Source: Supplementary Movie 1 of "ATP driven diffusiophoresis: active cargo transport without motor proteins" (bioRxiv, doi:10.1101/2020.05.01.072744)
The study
The authors put purified E. coli MinD (an ATPase) and MinE (which activates it) on flat supported lipid bilayers, without cells, and test how they interact with unrelated molecules anchored to the same membrane. The synthetic cargo is a DNA origami bar (110×16×8 nm) held to biotinylated lipids by streptavidin; "cargo-n" has n biotinylated attachment sites for streptavidin.

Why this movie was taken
It compares four conditions, in columns: no origami (lipid-bound streptavidin only), cargo-2, cargo-15 and cargo-42, with schematics above. Rows are fluorescence channels: MinD (green, 30% EGFP-MinD), origami (cyan, Cy5; none added in the first column) and streptavidin (magenta, Alexa568). All have 1 μM MinD and 1.5 μM MinE; origami, where present, is 0.1 nM. ATP starts the reaction. Confocal images, about 14 s apart; printed clock 0 to 1370 s. Scale bars 50 µm.

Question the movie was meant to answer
How are MinD, origami and streptavidin distributed on the membrane over time, and does this depend on the number of streptavidins per origami?

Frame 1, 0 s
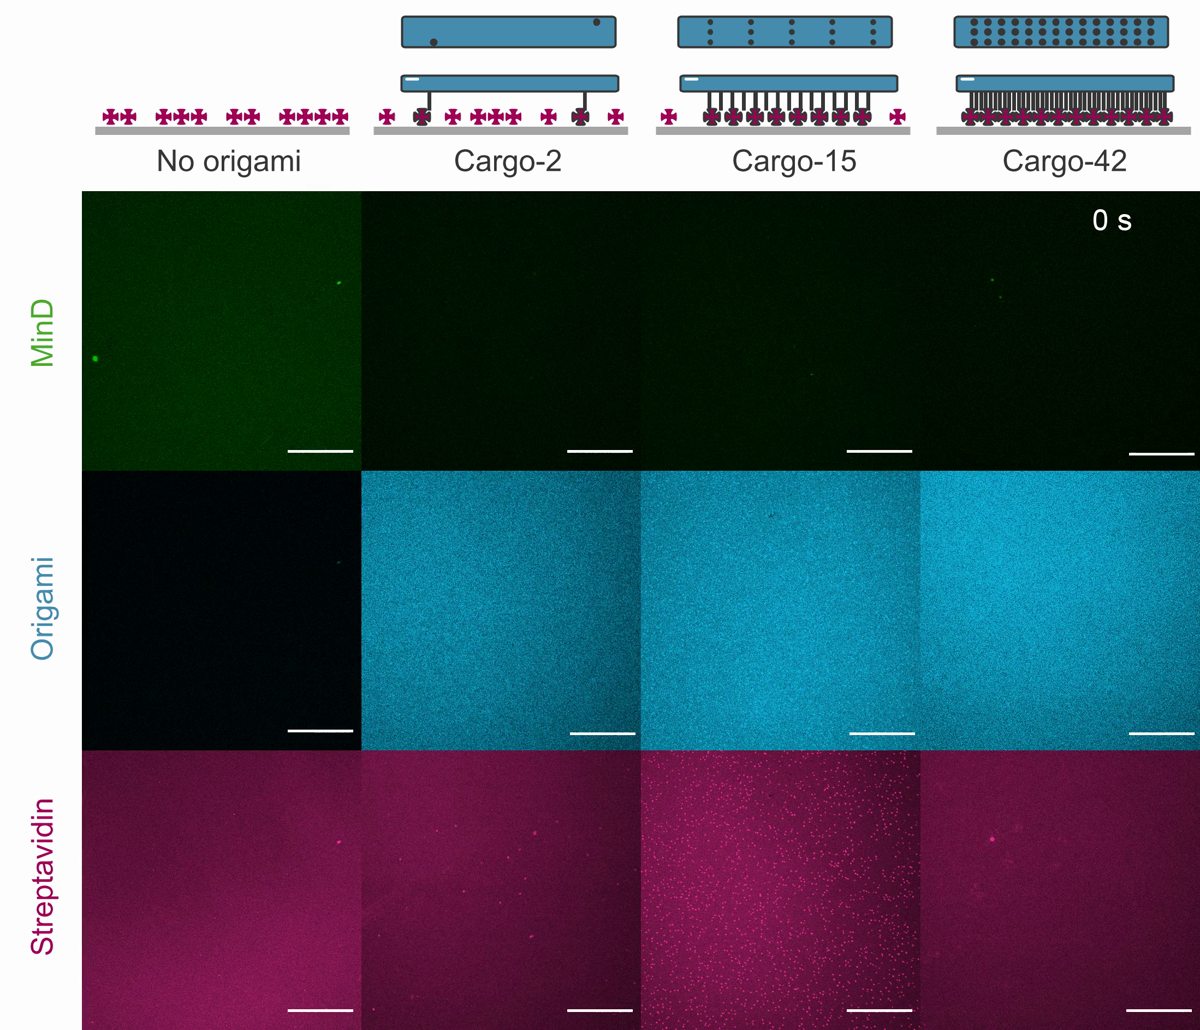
MinD and MinE form a reaction cycle that, in E. coli, oscillates from pole to pole and helps place the division site at midcell. From other work, ATP-bound MinD dimerizes, inserts its amphipathic helices into the membrane and recruits more MinD as well as MinE. MinE then triggers ATP hydrolysis, and MinD drops back into solution to exchange nucleotide and rebind. On flat bilayers, this cycle can generate travelling waves of MinD. The experiment asks whether such changing protein coverage can redistribute bystanders that merely share the membrane: lipid-bound streptavidin alone, or origami bars gathering up to 2, 15 or 42 streptavidins beneath them. More streptavidins give each cargo a larger membrane footprint and probably slower diffusion, so any response could depend on that number.

At 0 s the Min system has not patterned the membrane. MinD is faint and featureless in all four conditions, as expected if little has bound; the higher signal without origami is also uniform and could be protein in solution or background. Origami covers the bilayer evenly in the three cargo conditions, and streptavidin is broadly spread, its smooth gradients probably reflecting uneven illumination. Cargo-15 also carries many streptavidin puncta, probably small aggregates, which precede any MinD pattern and so cannot be attributed to one.

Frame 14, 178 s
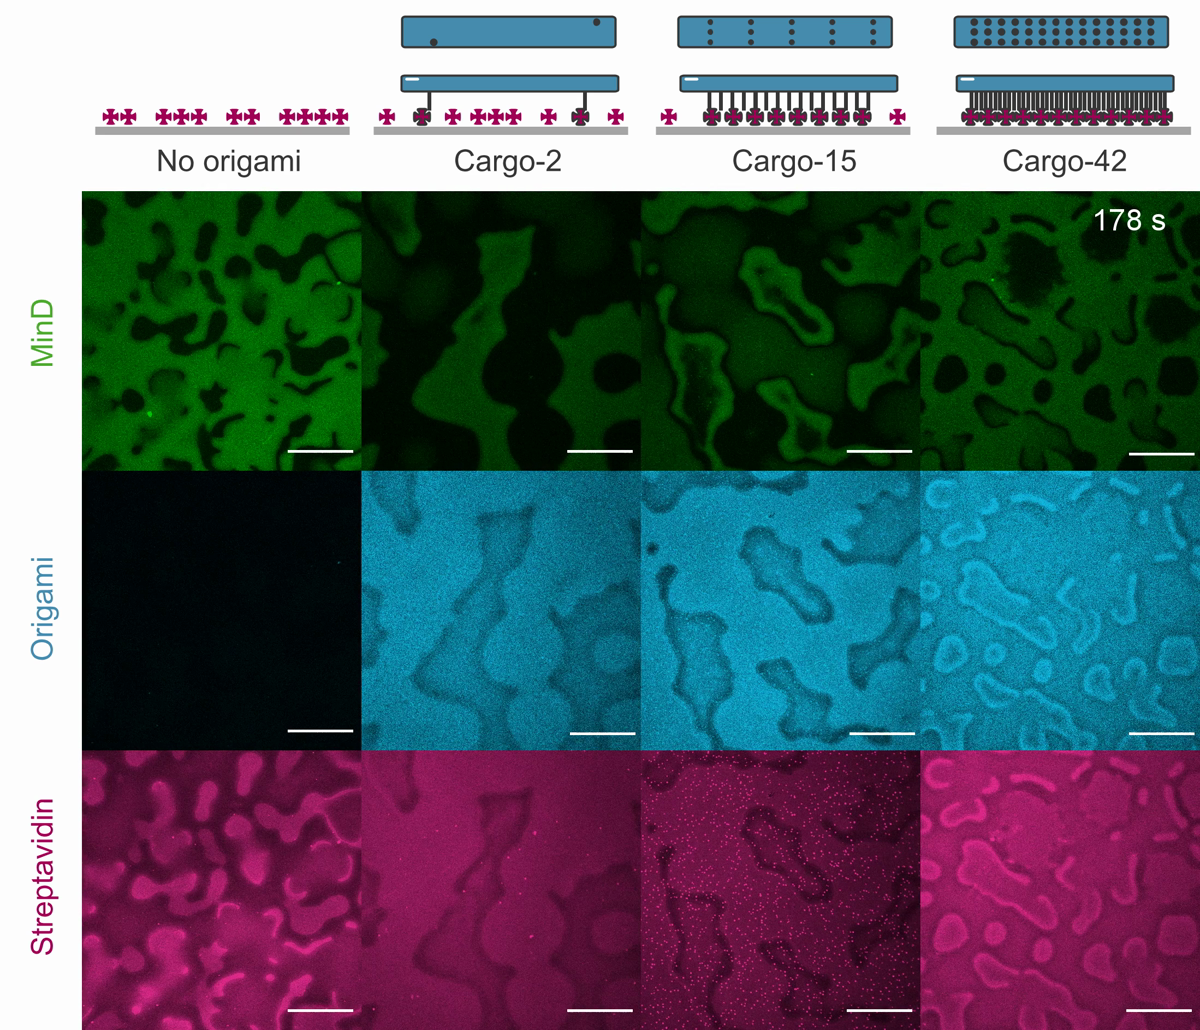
MinD and MinE have begun cycling, and lipid-bound streptavidin and both kinds of anchored cargo move out of MinD's way in every condition. Without origami, MinD patches were excluding streptavidin by 27 s; by about 82–109 s MinD had left them and bound the surrounding membrane, and streptavidin reversed with it, now gathering in MinD-poor islands. Cargo-2 and cargo-15 were depleted under small early MinD patches, recovered as MinD became nearly uniform, and are depleted again beneath large domains, most strongly along domain edges, by about a fifth in both. Those domains are already emptying from their cores in cargo-15, leaving MinD densest at the rims. In cargo-42, MinD covered most of the membrane at 54 s before any origami pattern was visible, so cargo follows with a delay. That pattern has since inverted: strips that held MinD and excluded origami at 123 s are now MinD-poor islands outlined by accumulated origami.

This reversibility, with total cargo-15 origami falling only slightly and smoothly while MinD comes and goes, suggests lateral displacement rather than cargo loss. MinD probably pushes cargo by crowding or by friction as its gradients drive fluxes; specific binding seems unnecessary. In earlier flat-bilayer work, MinDE waves also displaced lipid-anchored streptavidin, described as a propagating diffusion barrier (PMC6158289). Streptavidin follows the origami, whereas cargo-15 puncta hardly move and are probably immobile. The conditions are at different phases, so dependence on streptavidin number cannot yet be judged.

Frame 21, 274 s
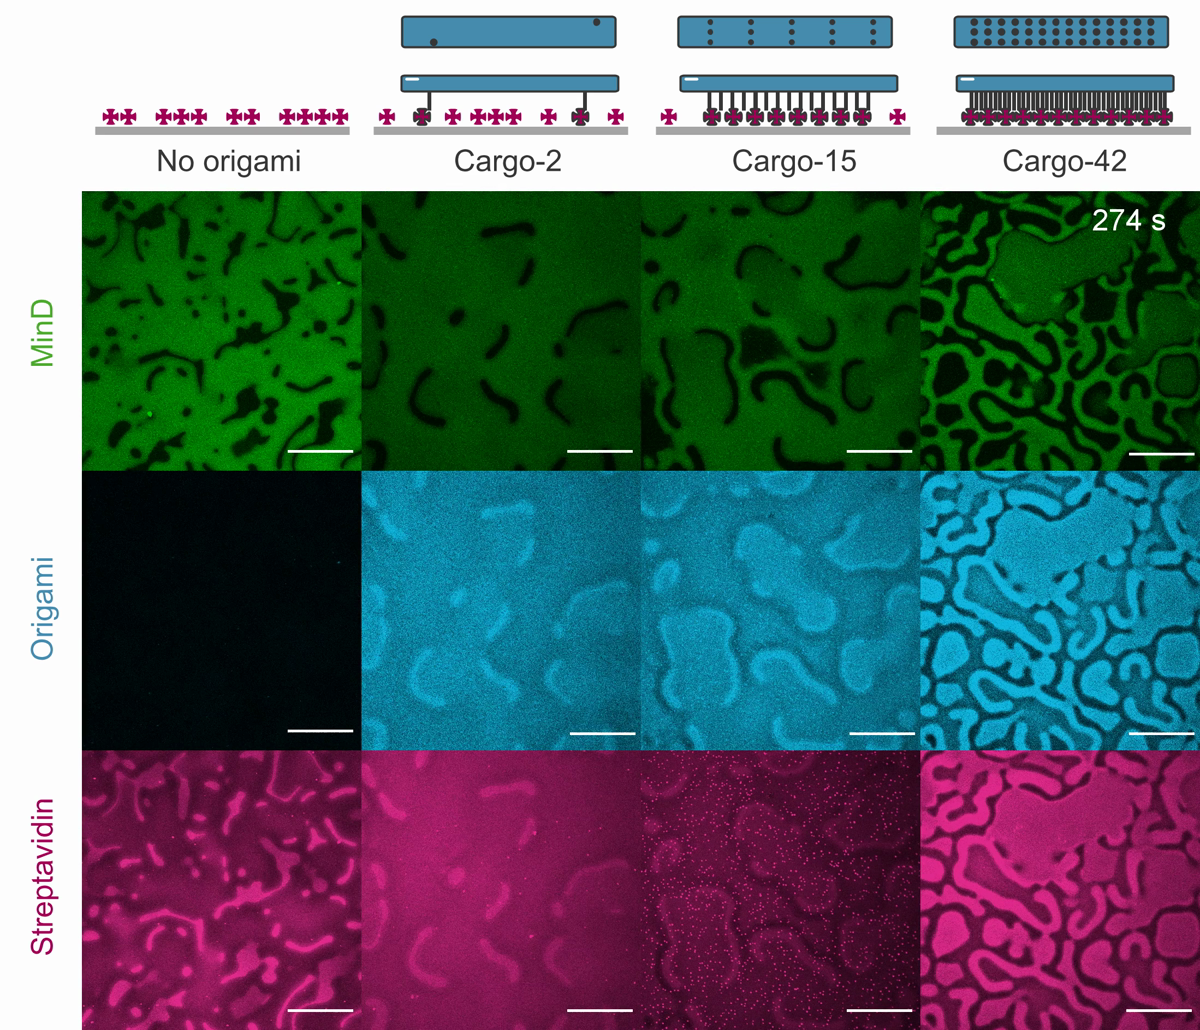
MinD and MinE run through another turnover in cargo-2 and cargo-15, and the cargo pattern reverses with it. The MinD domains of 178 s empty while MinD binds the surrounding membrane. The cargo-depleted edges fade by about 205–219 s, and both origami species then become enriched where MinD had been. MinD later fills these areas again, leaving MinD-poor crescents where cargo is concentrated.

Cargo does not simply mirror local MinD. In cargo-42, MinD empties a large island by 205 s, then returns as a diffuse sheet from 232 s and reaches about 70% of its level in the surrounding strips; origami there stays near 90% of the nearby cargo-rich level. In cargo-15 too, origami stays high after MinD returns. Redistribution therefore lags, or depends on MinD's gradients and fluxes as well as its density.

Cargo-42 shows the strongest origami contrast. Its smaller islands persist and join into a labyrinth, with origami and streptavidin most depleted just outside their borders. This fits stronger transport with more streptavidins, but longer-lived MinD gradients could also let cargo accumulate. Without origami, MinD-poor islands narrow into strips that still concentrate streptavidin.

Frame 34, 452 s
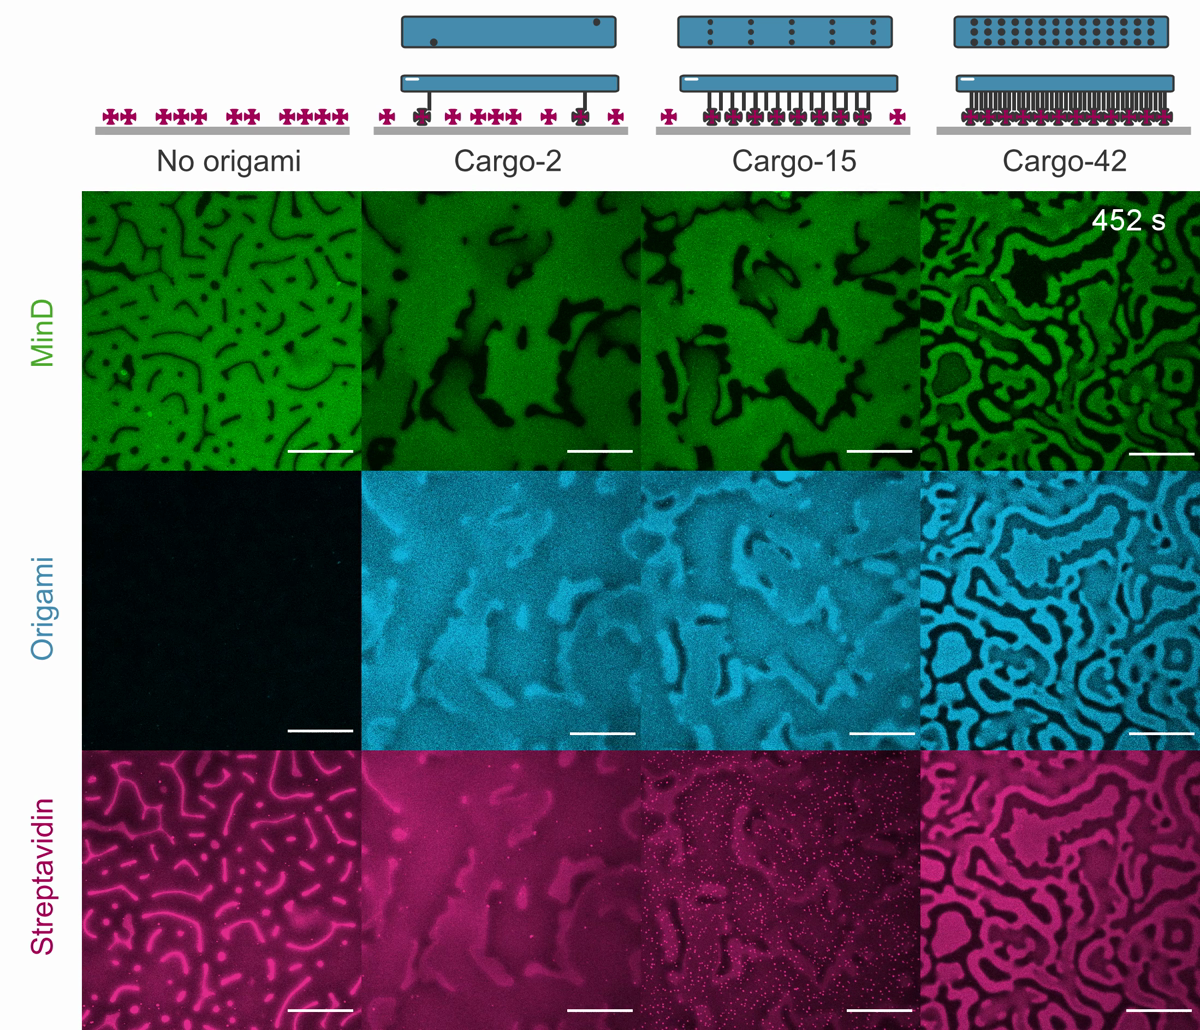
MinD and MinE keep cycling in cargo-2 and cargo-15, while the other two conditions settle toward more persistent patterns. In cargo-2 and cargo-15, MinD leaves large areas abruptly by about 301 s, refills many with diffuse fronts by 356 s, then opens new gaps elsewhere. Origami is enriched in the gaps and depleted just across their borders, deepest about 4 µm inside the MinD-covered side and milder farther in, so the push acts mainly at MinD borders. These contrasts soften after MinD returns, so cargo is repeatedly moved and then partly relaxes by diffusion.

With similar gaps open at 301–328 s, the depleted rims hold nearly the same share of origami in both conditions, about 70–80% of the gap level. While borders are this short-lived, going from 2 to 15 streptavidins makes little visible difference.

In cargo-42, origami first thins along the inner margin of the large MinD-covered island. MinD then vacates the island's core after 356 s but remains in a surrounding ring. Origami and streptavidin leave that ring, subdividing the cargo-rich island. Persistent boundaries probably give cargo time to sort. Without origami, MinD squeezes streptavidin into narrow lines and spots.

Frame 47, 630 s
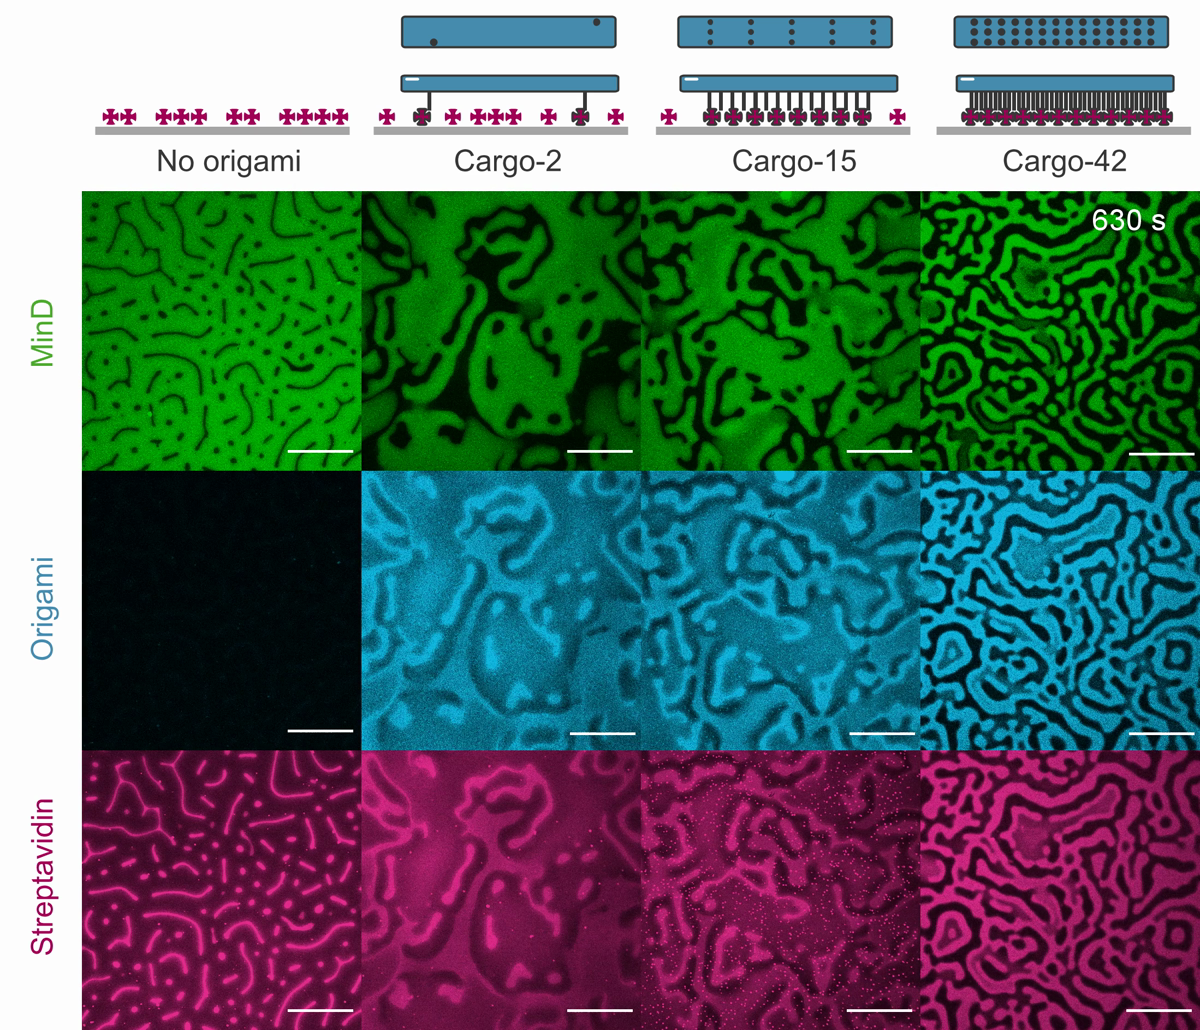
MinD and MinE are shifting from whole-domain turnover toward longer-lived borders in cargo-2 and cargo-15, so cargo sorting builds up instead of being erased. Large gaps still open and refill: in cargo-2, a central gap prominent at 506 s has largely refilled by 575 s, while others open nearby. But many narrow MinD-poor bands now survive several frames, and in cargo-15 they form a labyrinth around a few remaining broad domains. Origami and streptavidin concentrate in these bands and leave broader depleted margins in the adjoining MinD-rich membrane. MinD signal on covered membrane has also grown about 1.6- to 2.3-fold since 178 s across the four conditions, so the borders are steeper.

With bands now present in all cargo conditions, origami just inside MinD falls to about 70% of the band level in cargo-2, 57% in cargo-15 and 28% in cargo-42. This is the first clear sign that streptavidin number matters, though pattern spacing and age still differ.

In cargo-42, MinD re-enters the large island's core from about 465 s and holds roughly 60–70% of its strip level, yet origami stays at nearly 80% of the neighbouring band level; the island then shrinks as the labyrinth becomes more uniform. This again argues against simple local exclusion. Without origami, streptavidin lines mostly persist, some breaking into spots.

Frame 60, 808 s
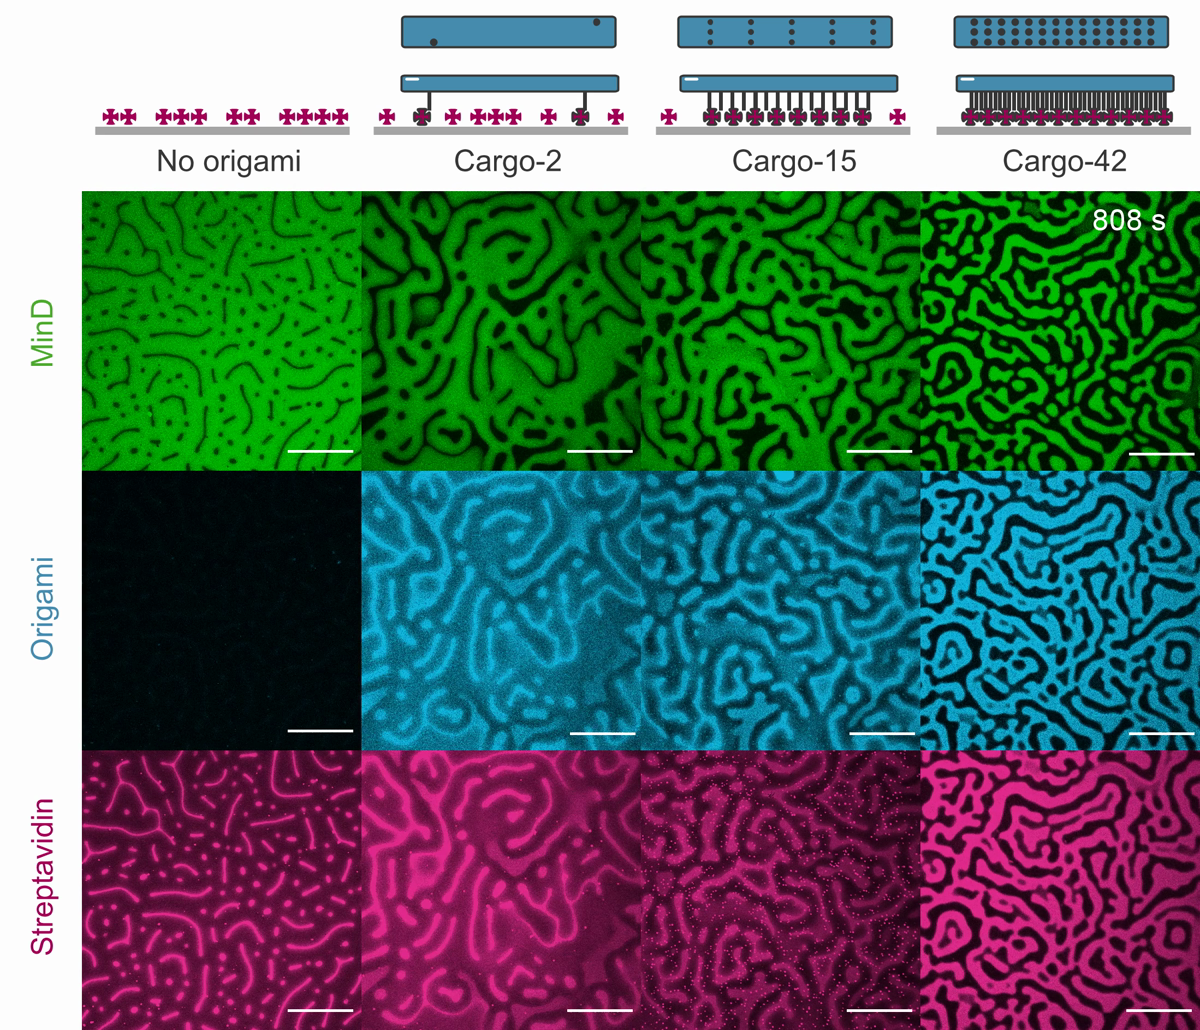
MinD and MinE now break most remaining broad domains in cargo-2 and cargo-15 into labyrinths, so more of the membrane has lasting borders that sort cargo. In cargo-2, MinD refills the large gap beside the central domain by 685 s, then leaves that domain's interior by 712 s and returns between narrow MinD-poor bands. Only part of the field still turns over broadly, with a fresh gap at 808 s. Origami and streptavidin collect along the new bands.

With both patterns now labyrinthine, cargo-15 still has darker origami-depleted zones than cargo-2, and cargo-42 the darkest: about 48, 66 and 16% of the band level remain just inside the MinD border. Similar pattern geometry makes a dependence on streptavidin number more convincing.

In cargo-42, MinD strips replace most of the diffusely MinD-covered patches, including the island core, and cargo sorts to nearly uniform contrast; a few small weak patches persist near the field edges. MinD-poor membrane takes up just over half of the cargo-42 field, against about a third in cargo-2 and cargo-15, although individual bands are similarly wide. Dense cargo may hinder MinD binding, though sample differences could explain this. Without origami, the streptavidin lines barely change, suggesting a near-stationary pattern.

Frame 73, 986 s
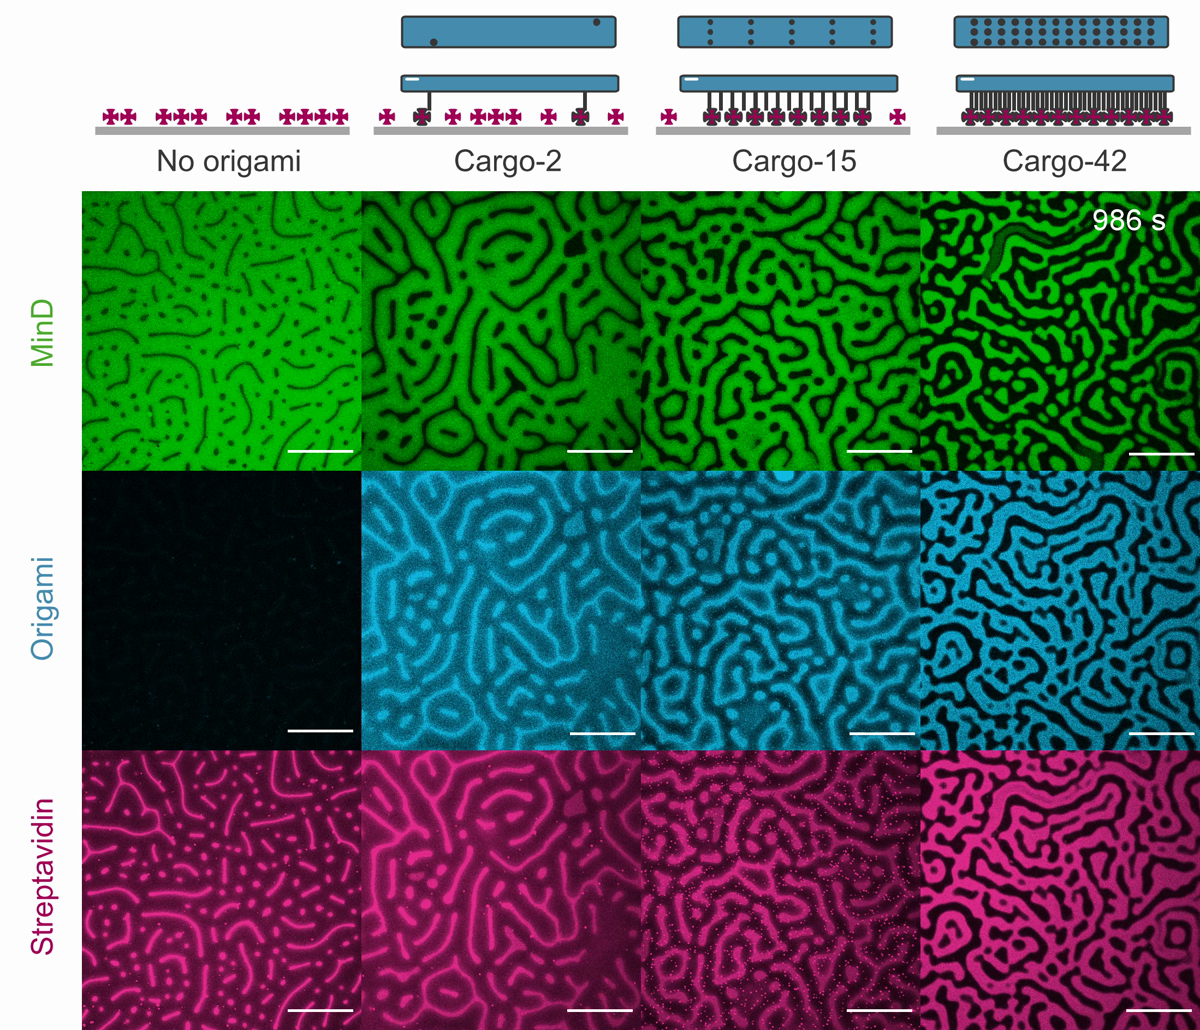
MinD and MinE have now nearly settled into quasi-stationary labyrinths in all three cargo conditions, so cargo sorting is being maintained more than rebuilt. Whole-domain turnover is dying out: in cargo-2, MinD vacates one area near the central domain and another near the field edge by 835–863 s, then refills both by about 931–959 s, leaving only a small origami-rich gap elsewhere at 986 s. In cargo-15, the last broad domains are mostly divided by MinD-poor bands and spots that collect origami. Because cargo gradients relaxed when MinD refilled earlier domains, their persistence here suggests that continued MinD cycling, probably still burning ATP, holds cargo against diffusion.

Origami depletion beneath MinD still deepens from cargo-2 to cargo-15 to cargo-42, now between comparable patterns. In cargo-42 the strips barely move, but from about 822 s a weak MinD front enters the widest cargo-rich band and travels about 95 µm along it by 970 s, roughly 0.6 µm/s. Behind it MinD reaches about a third of its strip level, yet origami stays within a few percent of neighbouring bands. MinD is therefore still exciting waves in a landscape that looks frozen, and dense cargo does not fully block its binding.

